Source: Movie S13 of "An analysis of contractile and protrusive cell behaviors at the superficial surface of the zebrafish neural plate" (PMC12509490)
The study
The authors use fast, high-resolution confocal imaging of living zebrafish embryos, together with serial block face electron microscopy, to examine how cells behave at the surface of the hindbrain neural plate as it narrows towards the midline and begins to form the neural keel. They also examine the enveloping layer (EVL), the thin non-neural epithelium that lies directly over the neural plate.

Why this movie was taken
It is part of the description of the interface between the two tissues, here from the EVL side. It is a dorsal view of a Tg(Krt18:lifeact-RFP) embryo at about 11.5 hours post-fertilization, during neural plate convergence; no mutation or treatment is mentioned. Lifeact-RFP reports actin in EVL cells (single channel, shown in grey). The EVL cells filmed sit immediately above the neural plate, and the deep (basal) side of the EVL is of interest. One panel, 60 frames, one every 10 s (about 10 min); no clock is printed. Scale bar 10 µm.

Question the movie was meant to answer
How is actin arranged at the deep surface of EVL cells, and does it change over time?

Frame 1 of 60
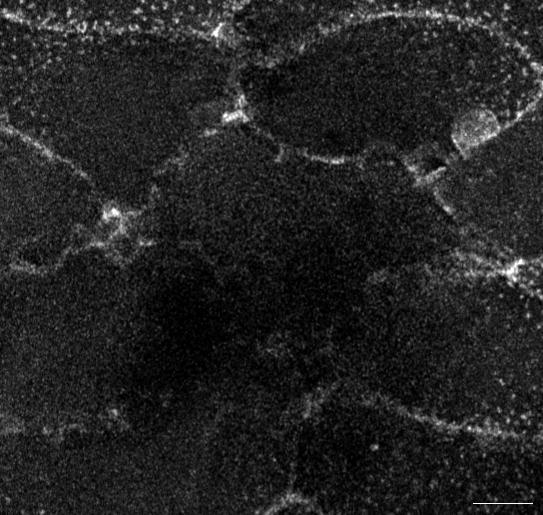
The enveloping layer (EVL) is a one-cell-thick sheet of large, flat, krt18-expressing epithelial cells that covers the embryo. In other work, its cells are joined by apical tight and adherens junctions, and until about 12 hpf their outer face carries F-actin puncta, the precursors of later microridges (PMC6704121). During epiboly their basal protrusions lie tightly against the underside of neighbouring EVL cells (PMC2700972). Here the deep face lies over the neural plate, whose cells are converging toward the midline. Lifeact-RFP labels filamentous actin in the EVL only, so the neural cells are unseen. The movie asks whether the deep surface is quiet or has active actin structures that could probe, grip or slide over the moving tissue.

At this moment, deep actin is concentrated at the edges of the EVL cells, while their broad central areas are nearly empty, with no stress fibres resolved. The borders are uneven: actin is densest where several cells meet, and short spurs and faint, sheet-like patches extend from these corners beneath neighbouring cells, probably as basal protrusions. A rounded, actin-filled body about 8 µm wide bulges from one border and may be a bleb or a broad protrusion. Dense puncta in the outlying cells are probably the apical precursors, where the curved sheet lets the optical plane cut closer to the outer surface. One frame cannot show which structures are moving.

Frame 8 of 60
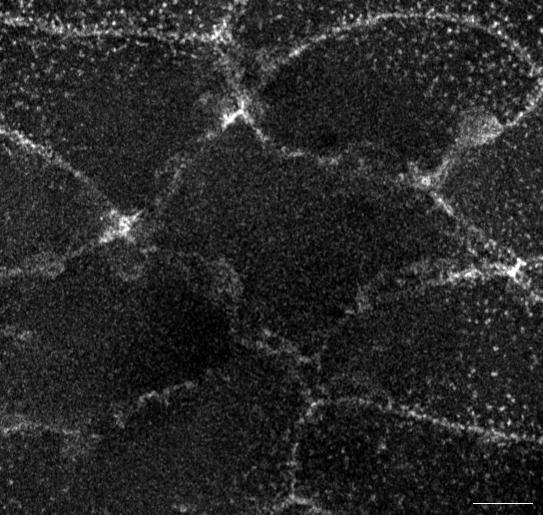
The EVL's deep edges are active: cells extend and reshape small actin-containing sheets within about a minute while the cell mosaic keeps its arrangement. A faint rounded sheet spreads from the left-hand multicellular corner beneath the adjacent cell and is still out at the end, a little paler, while lobes form along other borders. Beside the right-hand end of the central cell's upper-right border, an actin-poor gap 2–3 µm wide, enclosed by actin, closes within about 40 s. Actin fills most of these lobes rather than only rimming them, which favours flat, lamellipodium-like protrusions driven by branched actin, though actin-coated blebs retracting remain possible. The large rounded body keeps a sharp edge for the first 40 s or so, then shortens slightly, blurs and dims by about a quarter, but stays out from its border.

At the left-hand corner, actin goes from an open, irregular cluster to a compact one, perhaps as filaments gather or contract around the junction. The central cell's lower borders also emerge, but more apical puncta appear too, so the sheet has probably shifted through the focal plane; that could also explain part of the dimming.

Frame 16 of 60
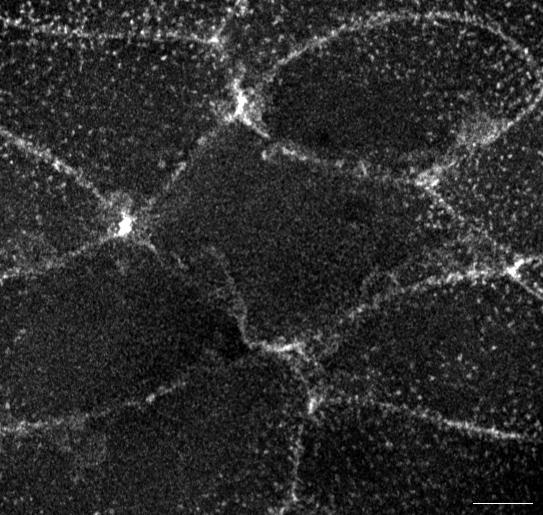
The EVL cells keep remodelling their deep margins while the cell corners hold position, so actin is turning over at the edges without cells exchanging neighbours. The rounded sheet below the left-hand corner is lost within about 20 s. Along the central cell's lower-left border, a filled, rounded lobe thins into a curved rim over about 30 s, then becomes a narrow, ragged sheet. On the next border below, another lobe rises and flattens within about 50 s. Such rapid, local cycles fit branched-actin protrusion followed by withdrawal.

At the corner below the central cell, two short parallel actin strands, perhaps the overlapping edges of adjacent cells, come together and form one dense bar within a minute. Actin at the left-hand corner also condenses further. Both could reflect actomyosin contraction or tighter edge alignment, but myosin is not labelled.

The large rounded body persists for the whole interval, broadening again and then blurring at the end, when a slight focal shift may contribute. Two and a half minutes at one site argues against a typical bleb, which elsewhere expands for 10–30 s and retracts over 1–2 min (PMC4632591).

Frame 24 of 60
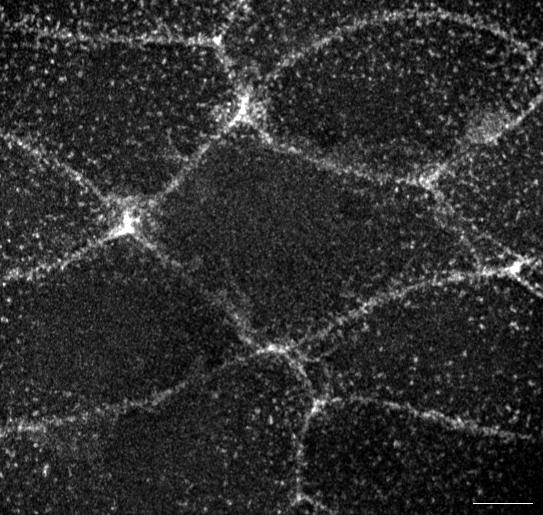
The EVL cells keep cycling their deep margins, but the view is shifting from those margins toward the junctions that hold the sheet together. Along the central cell's lower-left border, an arched, actin-rimmed lobe is still out at first, then collapses within about 20 s. A smaller filled lobe follows nearer the lower corner and fades within the next half minute, again fitting local, short-lived actin assembly.

By the end, the central cell's borders are straighter and more continuous, and more apical puncta fill its neighbours. Because this happens across the field, a slightly more apical focal plane is likelier than a coordinated withdrawal of protrusions. It suggests that straight junctions overlie ragged, mobile basal edges in the same cells.

The dense bar at the lower corner holds, but beside it the actin parts into separate strands that enclose a small actin-poor gap and then diverge, probably as basal edges slide apart. At the left-hand corner the core stays compact while a halo of puncta widens around it, which fits apical actin entering the plane. The large rounded body is still present after nearly four minutes, though dimmer, as expected if a deep structure is leaving focus.

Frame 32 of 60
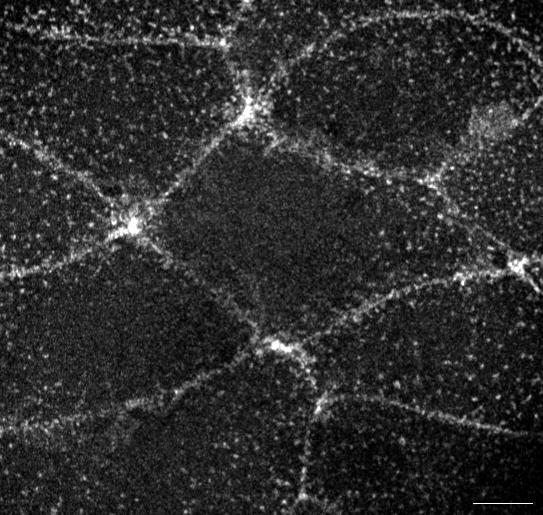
The EVL cells are remodelling actin border by border. The central cell's upper-left border loses a small side spur and a faint patch within about 30 s and becomes a clean line, while its upper-right border, narrow at first, frays into a broad, ragged fringe. A uniform focal shift would not drive neighbouring borders in opposite directions, so this supports real local protrusion and withdrawal, though slight tilting of the sheet could contribute.

Near the uppermost corner of the central cell, a small actin-rimmed loop appears for 10–20 s, then gives way to a short spur. A faint rounded sheet also spreads from the left-hand corner and fades within about half a minute. Just above that corner, a sharply actin-poor gap about 2–3 µm across opens against the border midway through the interval and stays open; it could be a bleb, an internalised vesicle or a local separation of the edges. The bar at the lower corner brightens and thickens while the strands beside it fade.

The large rounded body persists past five minutes, broadening and filling even though the plane is no deeper, so at least one structure is far longer-lived and can regrow. The corners keep their arrangement and the cell centres stay actin-poor, consistent with remodelling confined to the margins.

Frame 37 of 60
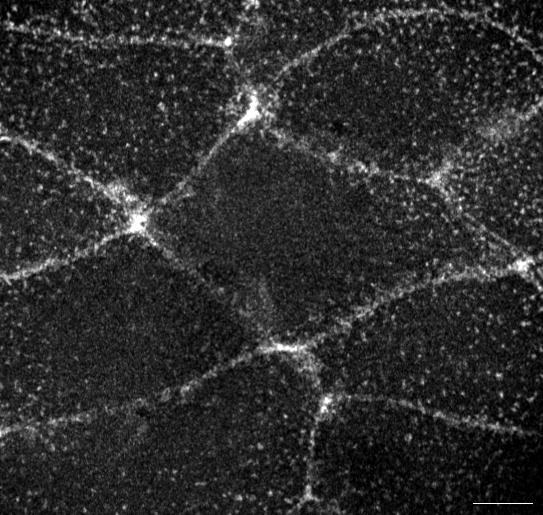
The EVL cells switch on a concentrated burst of actin at one site while protrusive activity continues elsewhere. Beside the left-hand corner, the actin-poor gap, open for about a minute, is replaced within about 20 s by a dense patch, which is strongest around 30 s and loosening by 50 s. This order resembles a bleb, where membrane bulges without actin and is then recoated and retracted. A typical bleb stops expanding and rebuilds its cortex after only 10–30 s, however (PMC4632591), so the long empty phase weakens that reading. With no membrane label, a branched-actin burst closing a gap between edges, or actin around an internalised vesicle, fits too.

On the central cell's lower-left border, a faint sheet with a curved rim spreads into its actin-poor area during the last 20 s. The large rounded body, after about six minutes, loses its outline and flattens into a diffuse band along its border. Nearby borders stay visible, so it is probably being partly withdrawn, though local tilt could contribute.

The lower corner's actin draws into a straighter, thinner bar, while the corners keep their arrangement.

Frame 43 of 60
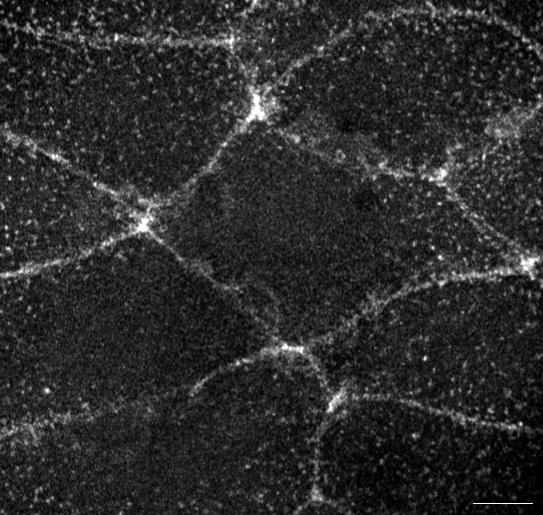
The EVL cells keep sending out broad basal sheets, now along much longer stretches of border. From the central cell's upper-right border, faint actin-filled lobes spread about 5 µm into the neighbour's territory over the last 30 s, probably the central cell reaching beneath it, though actin alone cannot show which cell owns them. On the lower-left border, the sheet noted earlier grows as a filled lobe for about 30 s, then loses its interior actin to leave a thin arched rim. This repeats the earlier filled-to-rimmed sequence, as if the actin network disassembles behind a persisting edge.

The lower-left cell's lower border becomes discontinuous: one part sharpens into a curved strand that stops abruptly, while the rest turns diffuse. This is probably basal edges separating or leaving focus, not a break in the junction.

The left corner's actin burst disperses within about 30–40 s. A compact patch remains at the large body's site, so that margin never fully empties. The corners hold their arrangement, although the whole mosaic slides together by about 1 µm, as in tissue movement or embryo drift.

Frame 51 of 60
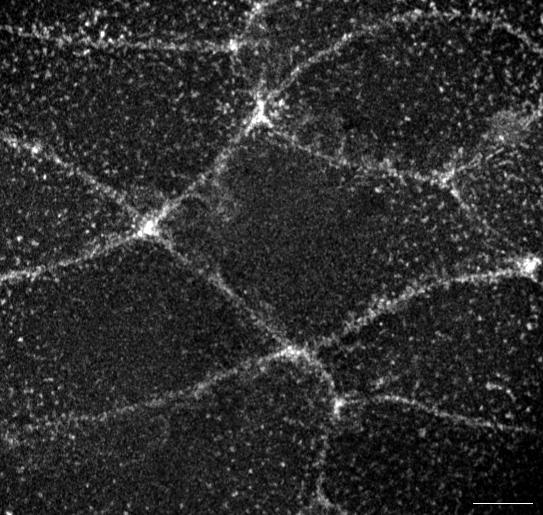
The EVL cells shift their protrusive activity to a different stretch of margin. The central cell's upper-left border, a clean line for the first 30 s, develops faint patches over the central cell's actin-poor area, then by about 70 s a fan with short ray-like strands, and finally a loop and diffuse patch reaching about 8 µm from the border. The upper-left neighbour is probably extending a branched-actin sheet beneath the central cell. A rounded sheet also fills the wedge above the left-hand corner and is already fading at the end.

Elsewhere, the upper-right lobes round out for another 20–30 s, then lose their outlines and break up into a spiky fringe, with a diffuse patch left near the uppermost corner. The lower-left arch collapses into a straight border. Slight changes of focus may contribute, but cannot explain the new fan.

The lower-left cell's interrupted border is continuous again, supporting an intact junction. The large rounded body's site refills into a broad patch, so protrusion there probably recurs or fluctuates.

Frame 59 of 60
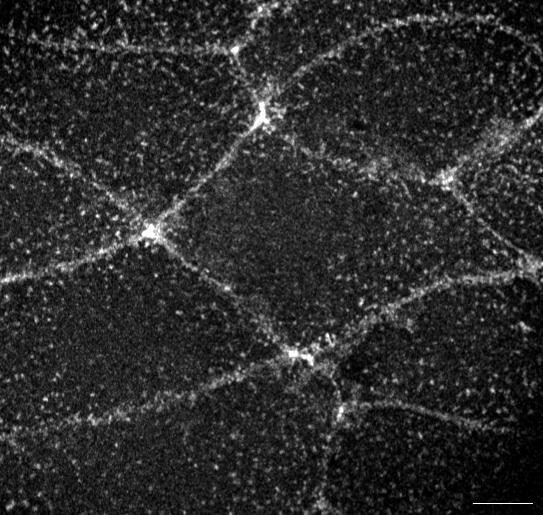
The EVL cells gradually withdraw the newest sheet and start protruding elsewhere, so deep actin keeps redistributing without the mosaic changing. The fan on the central cell's upper-left border stays extended for about 40 s while it dims, breaks into two short lobes by 50–60 s, and is nearly gone by 80 s, leaving a clean line with a faint haze. The middle and lower stretches of the upper-right border do the reverse, broadening into a diffuse actin cloud with short strands on both sides. On the lower-right border, the fringe facing the central cell subsides while a small tuft grows into the opposite neighbour, probably because either cell at a shared border can protrude. Small lobes also come and go on the lower-left border.

At the large body's site, actin spreads into an elongated band reaching the adjacent corner, which fits a recurrently protrusive margin better than one stable bleb. The lower corner condenses again as the strand below it fades. More apical puncta and a clearer right-hand border suggest slightly more apical focus, but cannot explain these opposing changes.

Over ten minutes, deep actin is thus marginal and dynamic beneath persistent cell contacts. Whether these sheets probe or grip the neural plate remains untested here.

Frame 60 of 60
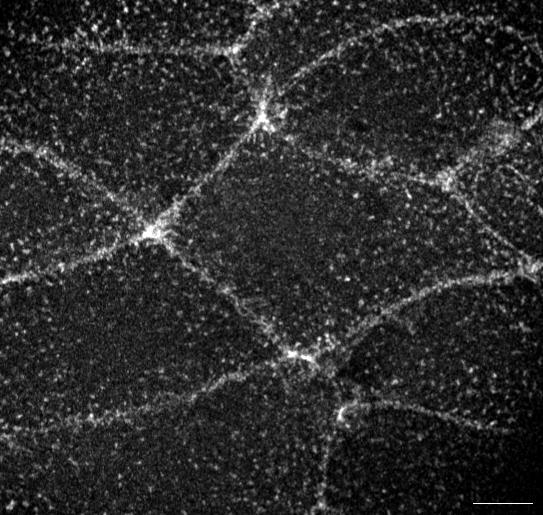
The EVL cells are still remodelling their deep margins as the movie ends, and ten seconds is long enough to alter fine actin structure but not the cell arrangement. At the left-hand corner the compact actin cluster loosens, and short curved strands reach into the central cell's territory. Just below the uppermost corner, a few tiny parallel spikes, about 1 µm long, line the border that had become clean. These could be small filament bundles or the start of another ruffle, but a single frame cannot show whether they would grow.

On the lower-left border a faint loop replaces a diffuse patch, and the corner below the central cell's lower corner curls into a hook, probably as basal edges shift. The actin cloud on the upper-right border thins, so that protrusion may already be subsiding, while the band at the large body's site persists. Protrusive activity therefore shows no sign of running down by the end of the recording.

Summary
The EVL is a sheet of large, flat epithelial cells whose stable contacts overlie changeable deep edges. Lifeact-RFP shows actin at borders and multicellular corners, with central areas mostly actin-poor. Throughout the recording, sheets, lobes, loops and spurs extend roughly 2–8 µm from the borders; small ones fade within 20–60 s and broad ones last one to two minutes or more, probably by branched-actin assembly and disassembly beneath neighbouring cells. By about 1.7 min, one lobe on the central cell's lower-left border had thinned to a rim. Around 5.5 min, an actin burst filled a gap that had been open for about a minute beside the left-hand corner, then dispersed. Near 7 min, broad lobes spread from the upper-right border. Near 8.3 min, a fan on the upper-left border reached about 8 µm, and it had almost gone by 9.7 min. One rounded body lasted over 5 min, and its site remained actin-rich to the end. Cells kept their neighbours, although the corners shifted together by several micrometres, mostly in the second half (sheet movement or embryo drift). Increasing apical puncta, chiefly in the first five minutes and again near the end, suggest that focus moved slightly outward.

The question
The movie answers this partly. Deep actin is arranged mainly along cell margins, densest at corners, with fringes and faint sheets reaching over actin-poor centres and no resolved stress fibres (frames 1 and 16). It does change over time: lobes turn over within one or two minutes, and corner actin changes shape. Frames 37, 43, 51 and 59 are the strongest evidence, because neighbouring borders change in opposite directions, which a uniform focal shift cannot explain. Later frames are less purely basal, since apical puncta increase; at this stage these are probably microridge precursors (PMC6704121). Without membrane or neural labels, the movie does not show which cell owns each protrusion, or whether protrusions touch the neural plate. The study's electron microscopy (Movie S15) shows an EVL cell sending a thin sheet beneath its EVL neighbour, between it and the neural plate, which supports reading these lobes as basal sheets.

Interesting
1. One border site stayed actin-rich for ten minutes, first as a body about 8 µm wide and later as a band. It could be a long-lived protrusion, a recurrently active site or an underlying structure indenting the cell. The study's alpha-catenin movie (Movie S14) shows broad sheets that stay beside one EVL border for five minutes while changing outline, which favours a fluctuating basal sheet. Persistence is fairly certain; identity is not. Mosaic membrane labelling with z-stacks, or correlative electron microscopy, would test this.

2. Some lobes went from filled to rimmed before collapsing (by frame 11 and again near frame 43). Interior actin may disassemble while an edge persists, or the lobe may tilt out of focus. I am moderately confident in the sequence, less in the mechanism. Faster volumetric imaging of membrane, actin and Arp2/3, with acute Arp2/3 inhibition, would separate these.

3. Corner actin changed shape without neighbour exchange: strands at the lower corner merged into a bar within a minute, and later strands beside it parted and faded while the bar held. This could reflect contraction, or shifting overlap of basal edges. The changes are clearest in the first five minutes, when focus was also moving, and the left-hand corner's core is saturated, so pulsing is not established. Myosin-II does line EVL perimeters in the study's Movie S8, so contraction is plausible but a guess. A myosin reporter here, laser ablation and ROCK inhibition would test it.

